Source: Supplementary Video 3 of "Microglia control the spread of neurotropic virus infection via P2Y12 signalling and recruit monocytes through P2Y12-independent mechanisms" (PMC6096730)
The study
The authors ask how microglia, the brain's resident immune cells, respond to neurons infected with a neurotropic herpesvirus (pseudorabies virus), using live mice and cell cultures. In the culture work they film microglia placed together with neurons or astrocytes, with or without virus.

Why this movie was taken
It is an uninfected control for the neuron-microglia co-cultures; no virus was added. Primary neuronal cultures were prepared from embryonic day 15 mouse cortex, and microglia from Cx3Cr1+/GFP mice were seeded on top. Green is GFP, which marks the microglia; the grey image is phase contrast and shows all cells, including the unlabelled neurons and their processes. Single panel. Phase-contrast and fluorescence images were taken every 10 min on an inverted microscope; the legend gives a 12 h period, and the clock printed in the frames runs from 0 h to 11 h. Scale bar 50 µm.

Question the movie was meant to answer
How does a microglial cell behave among uninfected neurons, and what, if anything, happens to the neuronal processes near it?

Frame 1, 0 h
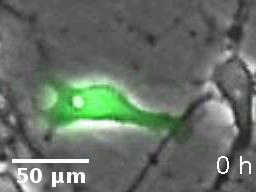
The microglial cell here shares a dish with cortical neurons, whose thin, dark processes run around it and converge near phase-bright, rounded structures that are probably neuronal cell bodies. Its GFP is expressed from one Cx3cr1 allele; the other still encodes the receptor for fractalkine, a ligand that neurons display and shed. Microglia are known to survey their surroundings by actin-driven extension and retraction of processes, to sense signals such as ATP from stressed cells, and to engulf debris. With no virus present, the experiment asks how much of this movement, contact and possible engulfment is baseline behaviour, and whether neurites survive it.

At the start the microglia is elongated and polarised, roughly 90–100 µm from end to end, with a broad body and one tapering arm. That arm reaches a neurite that runs past a rounded neighbour, and overlaps it; this suggests contact, although a flat image cannot prove adhesion. The neurite continues on past this point and looks intact. A round, phase-bright inclusion about 7 µm across sits in the cell body, probably a vacuole or phagosome, and a larger, dimmer rounded structure lies at the opposite end, perhaps a vacuole or material being enclosed. The cell may therefore already be phagocytically active, but one frame cannot show its direction of travel.

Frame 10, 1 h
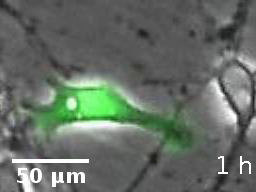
The microglia probes at both ends while its body stays almost in place, and the neurite under its arm keeps its contact with the neighbouring cell while sprouting a branch. The arm tip spreads past the neurite into a thin, GFP-dim lamella, probably by branched-actin assembly, and the opposite end sends out fingers. This looks like surveying rather than migration.

The neurite first swings from an arc to a forked kink, then straightens, suggesting that its attachment shifts under tension. It later thins beyond the microglia but can still be traced to the neighbour at 1 h. Just past the arm, a forked, dark, growth-cone-like tip leaves its side in the second half of the interval and sweeps over some 20 µm, probably searching with filopodia. Outgrowth therefore continues beside the microglia, and no severing or engulfment is visible.

The rounded neighbour is probably a neuronal cell body: it has a closed dark outline about 20 µm wide, a textured interior and an outer halo, and neurites leave it. The dim round structure opening between the rear protrusions argues against a vacuole. The bright inclusion persists.

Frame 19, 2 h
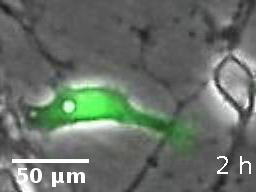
The neurite's new branch grows on, and the microglia neither blocks nor visibly engulfs it. The growth-cone-like swelling first wavers within about 15 µm for roughly an hour, broadening and turning, then advances 15–20 µm in the last 10 min to reach a dark speck that was already there. The thin shaft behind it is now roughly 60 µm long. This stop-and-go advance suits a growth cone driven by actin and microtubule assembly. The neurite's older stretch, which runs on to the neighbouring neuronal cell body, is thin but stays traceable throughout. The microglial arm has therefore lain across this neurite without cutting it or stopping its outgrowth.

The microglia stays in place, its arm tip still overlapping the neurite and its lamella fluctuating. The rear fingers merge into one blunt protrusion, where a small phase-bright spot, possibly a new vesicle, appears. The large inclusion, still about 7 µm across, rounds up with a sharp rim, supporting a fluid-filled vacuole or phagosome whose contents remain unknown.

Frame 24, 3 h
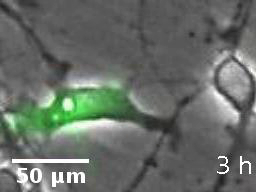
The neurite keeps both of its paths around a nearly stationary microglia: its branch advances out of view, while its stretch to the neighbouring cell body darkens by 3 h. The growth cone, having met the speck, creeps forward by several micrometres in 20 min, then covers roughly 10 µm in the next 10 min and leaves the view, trailing a thin shaft. That shaft's base later becomes nearly invisible, through thinning, retraction or defocus. The stretch on the near side survives throughout. Another neurite's growth cone spreads and narrows beside the microglial shoulder; thin links briefly bridge the gap, but their owner is unclear.

The microglia broadens its rear protrusion toward the neurite bundle while its front lamella shrinks to a stub, consistent with shifting actin-driven protrusion. At 3 h GFP vanishes from the arm, but the whole GFP outline jumps about 8 µm rearward while the phase-contrast body stays put, so the two channels are misaligned and no arm is lost. A small bright vesicle appears beside the persistent inclusion, possibly carried inward from the rear; no neurite engulfment is visible.

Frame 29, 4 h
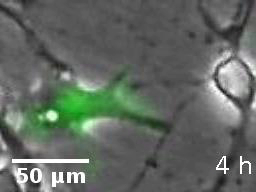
The microglia breaks its standstill: it first adds a new process, then abruptly shifts material toward its rear. A blunt shoulder bud sharpens over roughly 40 min into a finger, probably by actin assembly. In the last 10 min the large inclusion and its small companion vesicle move about 9 µm rearward, while the body spreads near the neurite bundle, narrows toward the arm and turns darker in phase contrast, as a flatter cell would. Contractile actomyosin flow could drive this, perhaps beginning migration, although the arm tip still overlaps the neurite. Hazy GFP between finger and arm may be thin lamella or channel mismatch.

The neurite under that tip stays traceable to the neighbouring cell body, though both of its sides thin. The dark varicosity on the near side has not moved. The shaft of the departed growth cone fades. The other growth cone narrows beside the shoulder, where a small phase-bright body appears, origin unknown. Neurites also splay apart above the neighbouring cell body, so remodelling occurs away from the microglia too. No engulfment is visible.

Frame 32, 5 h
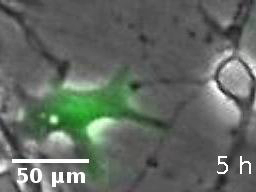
The microglia settles into a branched, surveying shape instead of migrating. A new arm becomes distinct from the underside of its body, tens of micrometres long, following a path where faint GFP had already hinted at a thin process. It probably grows by actin assembly, while the rear thins and phase-bright gaps open between the cell's extensions. The inclusion hardly travels further, so the rearward shift was probably redistribution rather than the start of migration.

Neurites meet the microglia at two more places. A thin neurite running from the neighbouring cell body sharpens and ends in a dark, growth-cone-like swelling beside the shoulder finger. The other growth cone bends toward the microglial body and appears to touch it; the phase-bright body there disappears, but uptake is not seen. The neurite under the original arm pales further but can still be followed on both sides.

The large inclusion shrinks from about 6 to 5 µm, with its companion still separate. In other macrophages, large fluid vacuoles shrink as salt and water leave them (PMC9203271), and the same could be happening here.

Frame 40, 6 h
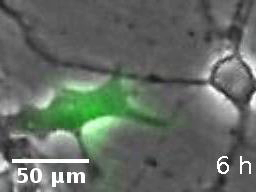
A growth cone crosses the microglia and joins a neurite from the neighbouring neuron, and the microglia neither stops nor visibly engulfs either. The neurite from that cell body first reaches the shoulder finger. The other growth cone then leaves the microglial body, turns along its upper margin and crosses the finger, with steps of up to about 25 µm in 10 min. A dark thickening appears beyond the finger, and by 6 h a thick, nearly straight neurite runs unbroken to the cell body. The growth cone probably followed the neighbour's neurite by adhesion, with tension straightening the shaft; fusion is not needed. The microglial margin may have offered a track, but guidance is unproven.

The microglia holds its place, its finger still overlapping the new link, while its underside arm narrows to a sharp phase-dark process. The large inclusion keeps shrinking, from about 5 to 3 µm, as it drifts toward the upper margin, and dims over the last 20–30 min until it is lost. Gradual fluid loss or digestion fits this better than sudden expulsion. The neurite under the original arm fades almost to background on both sides, leaving only its varicosity clear. Contact with the microglia is one possible cause, loss of its tip or anchorage another.

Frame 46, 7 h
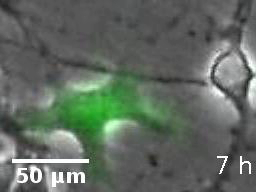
The microglia shifts its volume from the rear into its other extensions while staying among the same neurites. The underside arm, a stalk of about 5–8 µm for most of the hour, thickens to roughly 15 µm at its base in the last 10 min. The phase-bright gap beside it moves over to match, so this is real widening rather than GFP haze. The rear near the neurite bundle dims and thins, the shoulder finger broadens into a blunt margin, and the original arm's tip spreads into a faint lamella. Rear contraction pushing cytoplasm into actin-driven protrusions would probably explain this, but the arms still point different ways, so directed migration is not shown.

The neurite link persists across the microglial shoulder. Its thickening spreads out along the shaft toward the neighbouring cell body, as tension or moving cytoplasm would do. Its last few micrometres become hard to see against that cell's halo, so a small gap there need not mean detachment. On the far side it pales slightly and shows a node with a fine side branch. The cell body itself narrows. No engulfment is visible, and the large inclusion does not reappear.

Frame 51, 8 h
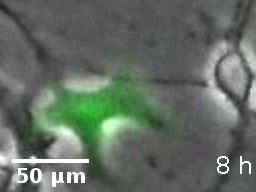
The microglia draws in its rear, becoming more compact without moving its body away. Its rear withdraws roughly 10 µm from the neurite bundle, mostly in the first 20 min, and a phase-bright rim forms where the broad protrusion had been. Over the same minutes the bundle swings from a diagonal to a steeper course, so adhesion between them may have given way under tension; which one pulled is unclear. Faint GFP over the bundle may mark thin remaining contacts. The underside arm persists, and GFP along the original arm draws in. Actomyosin contraction with loss of adhesion would probably explain the retraction.

The neurite link stays across the shoulder but looks weaker. Its segment from the neighbouring cell body remains clear, while its far-side segment pales, darkens again, then is faint by 8 h; the stretch that led on to the feeding neurite is nearly lost from view. The whole image goes out of focus early in this hour, so much of the paling may not be real, and a break cannot be claimed. No engulfment is visible.

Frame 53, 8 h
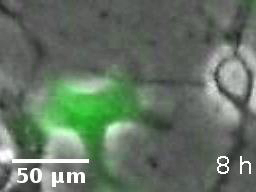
The microglia stays put, keeping its arms. GFP seems to fill the notch near the neurite bundle and leave the original arm, but the whole GFP outline jumps about 8 µm rearward in the first 10 min while the phase-contrast body hardly moves. The channels are therefore misaligned, and a real flow of cytoplasm to the rear is not shown. The original arm remains as a dark phase-contrast process, its tip slightly farther out, so it has not continued to shorten. A dark spike of roughly 10–15 µm rises at the shoulder and almost vanishes 10 min later. It could be a brief microglial probe or a neurite filopodium, as it carries no clear GFP; such quick extension and withdrawal suits actin.

The neurite link pales further but does not vanish: its far-side segment still shows faintly above the microglia, and its segment from the neighbouring cell body holds steady. The view is out of focus, so this paling need not mean thinning. That cell body shortens and rounds, away from the microglia. No engulfment is visible.

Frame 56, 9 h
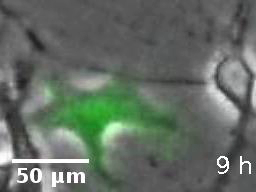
The microglia sends out fine processes again, still without moving its body away. A dark spike rises at the shoulder once more, at the same place as before, then shortens over 20 min, so this site probes repeatedly. The rear tapers into a pointed, GFP-dim process that reaches almost to the neurite bundle by 9 h, probably renewed actin-driven probing, while the bundle itself gathers into a compact cable. GFP lies over the original arm again, with a faint haze beyond its tip, as expected if the channels realign over a persisting arm and thin lamella.

The neurite link becomes easier to follow: its segment from the neighbouring cell body darkens slightly, and a thin line runs along the microglia's upper margin toward the feeding neurite. There a dark swelling roughly 12–17 µm long appears, possibly a travelling varicosity or an actin-rich wave. Thinning or defocus probably hid the connection before, although regrowth is possible. The neighbouring cell body changes outline slightly. No engulfment is visible.

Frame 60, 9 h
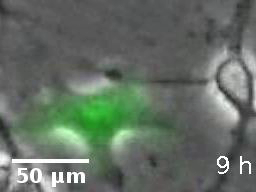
The neurite link carries moving swellings while the microglia again stays put. The swelling on the feeding neurite moves outward for about 20 min until it nears the edge of view. The link's far-side segment then thickens into a dark swelling, about 17 µm long and tapering toward the neighbouring cell body, and in the next 10 min a swelling lies about 21 µm nearer that cell, at the shoulder finger. If it is the same one, its pace of about 2 µm per min matches the growth-cone-like actin waves seen on other cultured neurites (PMC5741660); a cargo-filled varicosity or elastic recoil would also fit. The outer stretch toward the feeding neurite shows only as a faint beaded thread midway and is then lost in this out-of-focus view, so detachment cannot be told from fading. The segment from the cell body stays taut.

The neurite bundle briefly gathers against the microglial rear, then swings away, and the rear spreads into a broad, GFP-dim sheet, probably lamella. The underside arm's base widens from about 11 to 16 µm in the last 10 min. No severing or engulfment is visible.

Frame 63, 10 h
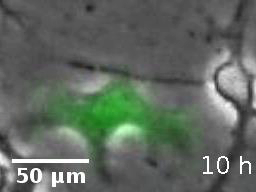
The neurite link is again traceable far beyond the microglia. Its single swelling gives way to a chain of dark beads that reaches back toward the neurite bundle, with a faint stretch joining them, so the link still extends past the shoulder and has not simply recoiled. The beads then fade, and by 10 h a dark, tapering segment joins the shaft from the neighbouring cell body in a nearly continuous line of roughly 90 µm. Material moving as varicosities or actin-rich waves along a persisting neurite fits this best, although rapid regrowth or a focus change remains possible.

The microglia stays anchored. Its underside arm narrows early to a stalk of about 7–10 µm, reversing its recent thickening, then widens again to about 12 µm. The original arm ends in a broad phase-dark tip, probably an actin-driven lamella. GFP seems to shift toward the shoulder in the last 10 min, but its whole outline jumps about 11 µm while the phase-contrast body stays still, so this is channel misalignment and not flow inside the cell. The shoulder lies against or under the link just as the link darkens, yet no severing or engulfment is visible.

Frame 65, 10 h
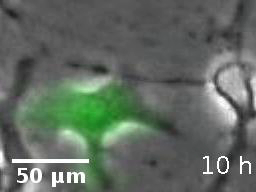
The microglia holds its position while its original arm draws in and the neurite bundle comes up against its rear. The arm first loses its spread tip and becomes a tapered, phase-dark process, then shortens by about 10 µm, probably as actin-driven protrusion stops and contraction takes over. GFP jumps back toward the rear in the first 10 min, but its outline moves as a whole while the phase-contrast body hardly moves, so a backward flow of the cell's contents is not shown.

In the last 10 min a thick, dark neurite bundle bows around the rear, lying close along its GFP-dim margin. Contact is likely, but whether the bundle swung in or was met by an advancing microglial margin is unclear.

The link's dark material compacts into one swelling that slides a few micrometres toward the neighbouring cell body; by the end a second, thinner swelling trails it. This supports a varicosity or actin-rich wave moving along the neurite. A pale gap of about 10 µm separates the swelling from the shaft beyond it, above the microglial shoulder; thinning, breakage or defocus could explain it. No engulfment is visible.

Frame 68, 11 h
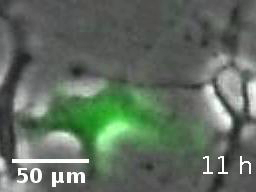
The neurite link can be followed past the microglia to the neurite bundle early in this interval, so it has outlasted this cell's repeated probing. A thin thread arches from the bundle's upper end to the link's swelling, and the shaft is continuous again above the shoulder, so the earlier pale gap was probably thinning or defocus, not breakage. The thread then fades from view. The swelling lies about 12 µm farther from the neighbouring cell body than before and then stays near there; it may have reversed, or a second swelling trailing it may have darkened instead.

The microglia stays in place and narrows its rear to a dark, GFP-dim process, which by 11 h reaches close to the bundle. The bundle has meanwhile straightened and swung outward. Loss of adhesion followed by actin-driven extension would probably explain this. The original arm shortens and blunts. In the last 10 min faint GFP fans out roughly 20 µm beyond it, but phase contrast shows no arm there and GFP lies off the body generally, so channel misalignment explains this better than a lamella. No engulfment is visible.

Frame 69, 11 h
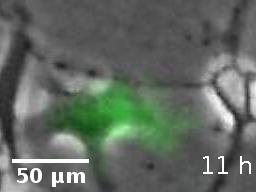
The neurite link again shows its connection to the neurite bundle, a path of more than 110 µm from the neighbouring cell body. Its single swelling is replaced by two dark beads about 20 µm apart, one on either side of the old position, with a thin thread running from the outer bead to the bundle. A varicosity or actin-rich swelling that split, or two that moved in opposite directions, would fit. The thread keeps appearing and fading in this soft focus, so it probably persists when unseen.

The microglia stays in place and remodels its rear again. The narrow probe near the bundle becomes a broad, GFP-poor grey sheet, probably lamella. GFP is still displaced away from the rear, so the sheet's dim signal does not show that it lacks cytoplasm. A dark spike of roughly 15–20 µm points from the upper rear margin toward the link; without clear GFP, it could be microglial or neuronal. The original arm stays short and blunt in phase contrast, and the underside arm remains a phase-dark stalk. No severing or engulfment is visible.

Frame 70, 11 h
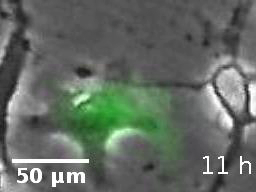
The microglia shows a sharp, phase-bright structure about 11 µm long at its upper rear margin, close to where the dark spike met the body. The spike itself is no longer visible. A dark line borders the structure, so a folding membrane ruffle or a newly closed fluid vacuole would fit, but a trapped halo or uptake of debris is also possible. Focus returns sharply in this frame, so the structure may be older than it looks. Nothing shows that the spike was engulfed. The broad rear sheet narrows again into a GFP-poor process with a dark spot, reaching toward the neurite bundle as the bundle's lower part swings slightly outward. This is probably lamella retracting around a remaining contact, and the cell body stays put.

The neurite link's two beads are replaced by one larger bead, about 10 µm long, between their former positions; merging varicosities would explain this. The outer thread to the bundle fades again. The shaft from the neighbouring cell body meets that cell's outline at a kink, which suggests it is still attached and under tension.

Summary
The microglia surveys its surroundings from a nearly fixed position, repeatedly extending and withdrawing processes among neurites that grow, branch and pull beside it. Actin-driven protrusion and actomyosin contraction probably power its movement. At 0 h it is elongated, with one arm overlapping a neurite that reaches a neighbouring neuronal cell body. By 1 h that neurite sprouts a branch just past the arm. By 3 h the branch has left the view, while the parent stays connected to the cell body; the parent then fades by about 6 h, leaving mainly a fixed varicosity. The microglia adds a shoulder finger by 4 h and an underside arm by 5 h. It later reshapes its rear and arms without sustained migration.

Around 6 h a growth cone crosses the shoulder and joins a neurite from the cell body. This link's segment toward the cell body persists to 11 h; its far side fades and reappears in an image that is out of focus from about 7 h. The large inclusion shrinks steadily and is lost by 6 h; a phase-bright structure appears in the last frame.

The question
This uninfected microglia stays among neurites for over 11 h and neither stops their outgrowth nor visibly severs or engulfs one. Frames from 1 to 3 h show a branch growing some 60 µm beside its arm, and the 6 h frames show a growth cone crossing its shoulder. Frames at 8, 10 and 11 h show the resulting neurite persisting beside it.

One neurite, under the original arm, is clear at 0 h, thin at 4 h and nearly lost by 6 h. It thins gradually and without visible uptake, so the microglia's role is unresolved. In the study's infected neuron culture, microglia instead flatten and fill with bright vesicles over 40 h. Flat images cannot prove contact, small uptake could be missed, and one cell cannot establish what is typical.

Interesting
First, neurites near the same microglia fare differently: one fades except for its varicosity, while the link persists. The fading happens in focus and is fairly certain; its cause, whether adhesion, neurite health or microglial action, is unknown. Labelled neurites filmed with and without microglia would test it.

Second, dark swellings on the link appear, shift and are replaced between 9 and 11 h. One apparent step, about 21 µm in 10 min, matches the 2–3 µm per min of actin waves on cultured neurites (PMC5741660), though cargo-filled varicosities or recoil remain possible. I am moderately confident that they move; 10 min intervals leave their identity open. Faster imaging with actin, mitochondrial and membrane labels would separate these.

Third, the microglia's inclusion shrinks from about 7 to 3 µm between 4 and 6 h before vanishing. Gradual shrinkage suggests fluid loss from a maturing vacuole, as in other macrophages (PMC9203271), more than sudden expulsion. The bright structure at 11 h may be a ruffle or new vacuole. Fluid-phase dextran, a lysosomal pH dye and z-stacks would test both.

